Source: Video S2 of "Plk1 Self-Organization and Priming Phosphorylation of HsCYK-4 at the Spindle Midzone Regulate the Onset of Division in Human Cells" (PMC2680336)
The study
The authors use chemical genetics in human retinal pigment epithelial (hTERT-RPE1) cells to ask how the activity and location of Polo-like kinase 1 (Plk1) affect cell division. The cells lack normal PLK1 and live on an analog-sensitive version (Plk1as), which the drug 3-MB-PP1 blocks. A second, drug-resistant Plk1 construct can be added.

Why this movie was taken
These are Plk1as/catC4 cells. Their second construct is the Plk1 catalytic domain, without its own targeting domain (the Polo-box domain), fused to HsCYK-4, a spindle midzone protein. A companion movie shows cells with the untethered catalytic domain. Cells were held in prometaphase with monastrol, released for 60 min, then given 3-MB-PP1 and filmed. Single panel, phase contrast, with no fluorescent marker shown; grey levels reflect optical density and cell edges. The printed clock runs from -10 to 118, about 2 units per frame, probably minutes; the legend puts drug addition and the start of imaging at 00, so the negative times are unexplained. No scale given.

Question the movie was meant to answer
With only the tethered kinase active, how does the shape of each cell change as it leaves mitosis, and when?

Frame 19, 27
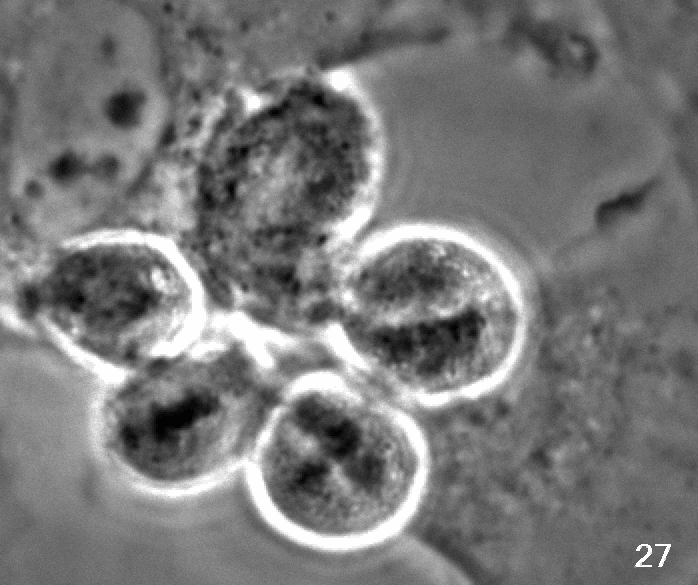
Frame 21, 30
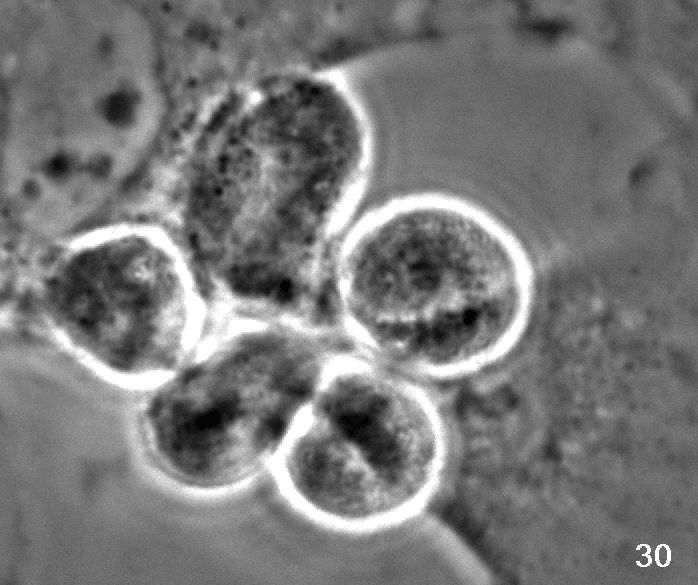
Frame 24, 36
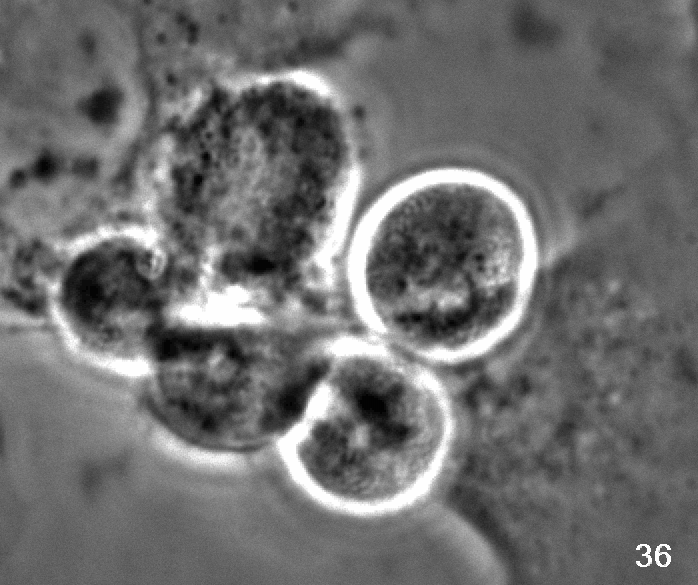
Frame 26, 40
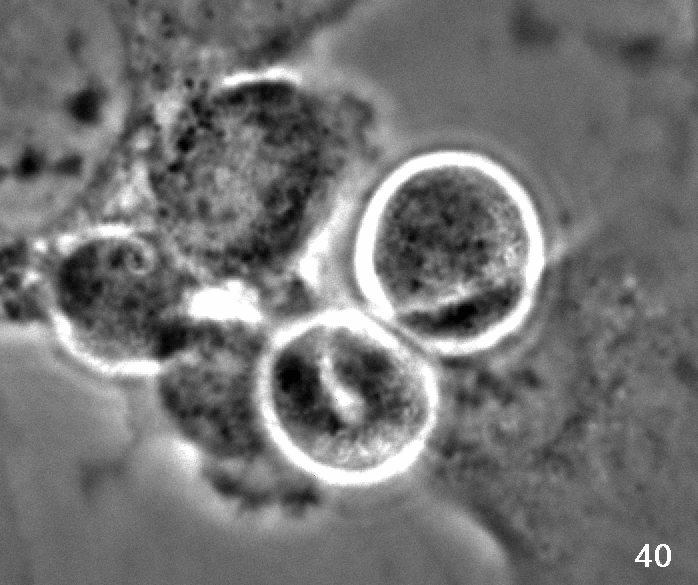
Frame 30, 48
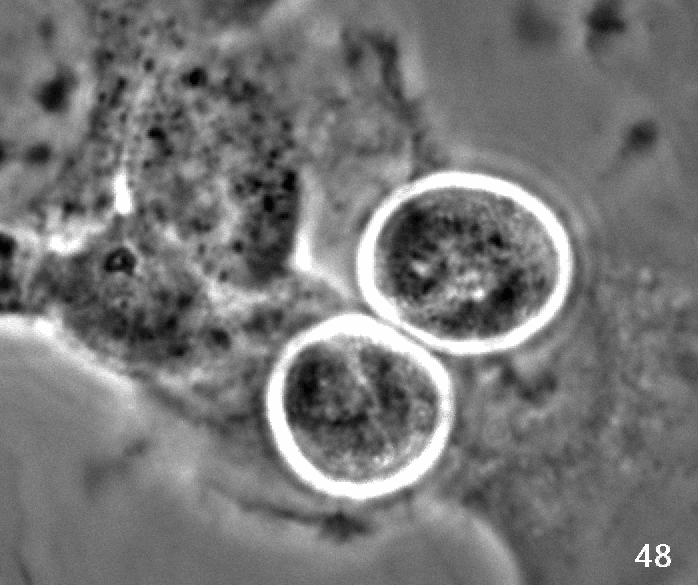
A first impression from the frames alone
Both delayed cells lose their plates before they furrow and never show clean anaphase plates. Seen: the right cell has a straight plate at 27-32 and the lowest cell a dense bar until about 32. By 48-58 both contain mottled or curved chromatin. They furrow from 62-68 without first showing the two compact parallel plates seen in the uppermost and left cells. Established: prolonged metaphase can scatter chromosomes through loss of cohesion (cohesion fatigue) or unstable attachments, and Plk1 supports attachment. Inference: they may leave mitosis from a disordered state, by checkpoint slippage or late satisfaction, so tethered kinase could promote furrowing even without an orderly anaphase. Spindle tilt could hide proper plates.

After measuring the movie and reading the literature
Late cells lose their metaphase plate, then furrow
In one movie of cells whose only active Plk1 is tied to the spindle midzone, the two slowest of four cells lose the visible line of chromosomes and still pinch about 20 to 30 minutes later, but whether the chromosomes really scattered or the spindle only tilted was not tested.

What cannot be tested comes first: without a DNA marker, z-stacks or a cyclin B or Mad2 reporter, this movie cannot show whether chromosomes scattered or the spindle tilted.

Two of four cells delay. Both lose the visible metaphase plate and later furrow, but only the right cell's loss is measured: its bar score goes 19.6, 29.4, 22.2 as a plate forms and vanishes. That plate lasts to clock 44-46, not 32. The lowest cell's loss is by eye; its score (25.3, 21.7, 21.4) does not support it. Both narrow from about 62-66.

Neither shows the sharp paired plates of three orderly anaphases, which score 101-127; the delayed cells reach at most 87 and 45 from 44 to 66. The score is imperfect: the right cell reaches 79 while plated, and the lowest 94-101 beside a bright slit at 38-40. Profiles also cut against a furrow without anaphase. The right cell has two separated masses by 60-62, before its furrow; the lowest has three, one at its waist.

In the untethered control, one of three measured cells loses its plate, stays mottled for about 40 units, then shows uneven masses (two-band at most 61) and no lasting furrow. The tether is therefore not needed for plate loss. That loss begins before printed 00, which weakens the drug as its cause. A second control cell blurs and then makes a clean anaphase, so a vanished plate need not mean scattering. The lowest cell's bar also turns about 90 degrees in 4-6 units.

I put loss of alignment during Plk1 inhibition at about 50% and tilt at about 40%. The nearest paper, PMC6599003, shows RPE1 cells aligning and then collapsing without Plk1 activity, including Plk1as cells in 3-MB-PP1; those arrest, whereas these furrow. PMC6240335 shows Plk1 inhibition tilting RPE1 spindles. Cohesion fatigue takes about six hours in RPE1 (PMC3149067), too slow. Slippage is untested.

The source paper labels the right cell as traversing anaphase and the lowest as furrowing, but its stills skip 28-69, and no passage or figure viewed mentions plate loss. Furrow rescue itself is its main result (12 of 18 cells).

What is left as new is narrow: in two tethered-kinase cells a deep furrow follows an untidy chromosome stage. It is a lead, not a finding.

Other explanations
1. Spindle rotation or tilt with ordinary out-of-plane anaphase, about 40%. FOR: lowest bar turns about 90 degrees in 4-6 units; control central cell blurs (bar 27.6 to 20.0) then makes clean anaphase (28.5; two-band 101-110); Plk1 inhibition tilts RPE1 metaphase spindles (PMC6240335); right cell shows two separated masses. AGAINST: mottling lasts 14 or more units versus about 6-8 in that control cell; masses stay broad when the division axis is in plane; third mass at the lowest cell's waist.

2. Cohesion fatigue, about 4%. AGAINST: RPE1 scattered 362±62 min after envelope breakdown and stayed so 10-25 h (PMC3149067).

3. Checkpoint slippage with unseparated chromosomes, about 4%. FOR: irregular masses. AGAINST: two masses before the right furrow; quick exit; authors label the right cell A4, traversed anaphase. No cyclin B or Mad2 readout.

4. Focus or overlap artefact alone, about 2%. FOR: sharpness shift; white slit at 38-40 is probably an overlap halo (inference). AGAINST: right plate fades without a field-wide change.

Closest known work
Nearest, opened: PMC6599003. Same: RPE1 Plk1as with 3-MB-PP1 (and BI2536) loses metaphase alignment. Different: no midzone-tethered kinase, and no furrow after collapse in passages read. Left as new: only the later furrow in tethered cells, 2 cells.
Opened: PMC3149067 (scattering after long arrest, including RPE1; far slower); PMC6240335 (Plk1 inhibition tilts RPE1 spindles; supports tilt rival); PMC7803464 (astrin-Plk1 and plate maintenance, HeLa in MG132, hours); PMC1853238 (Plk1 inhibited at anaphase: anaphase A intact, anaphase B and furrow blocked).
Abstract only: PMC2680334 (companion on Plk1-HsCyk-4-Ect2); PMC6816413 (commentary on PMC6599003).

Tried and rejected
Thresholding failed on touching cells; circle tracking failed after furrow start, so late centres were hand-set. Bar score could not establish loss in the lowest cell. Second-parallel-bar score missed the left cell's obvious anaphase (14.5) and was discarded. Two-band score finds all 3 visible anaphases but is high in some plated or overlapped frames, so it cannot date separation. The lowest cell's double band at 38-40 as anaphase: rejected because it fades and no furrow follows for over 20 units; not proven.

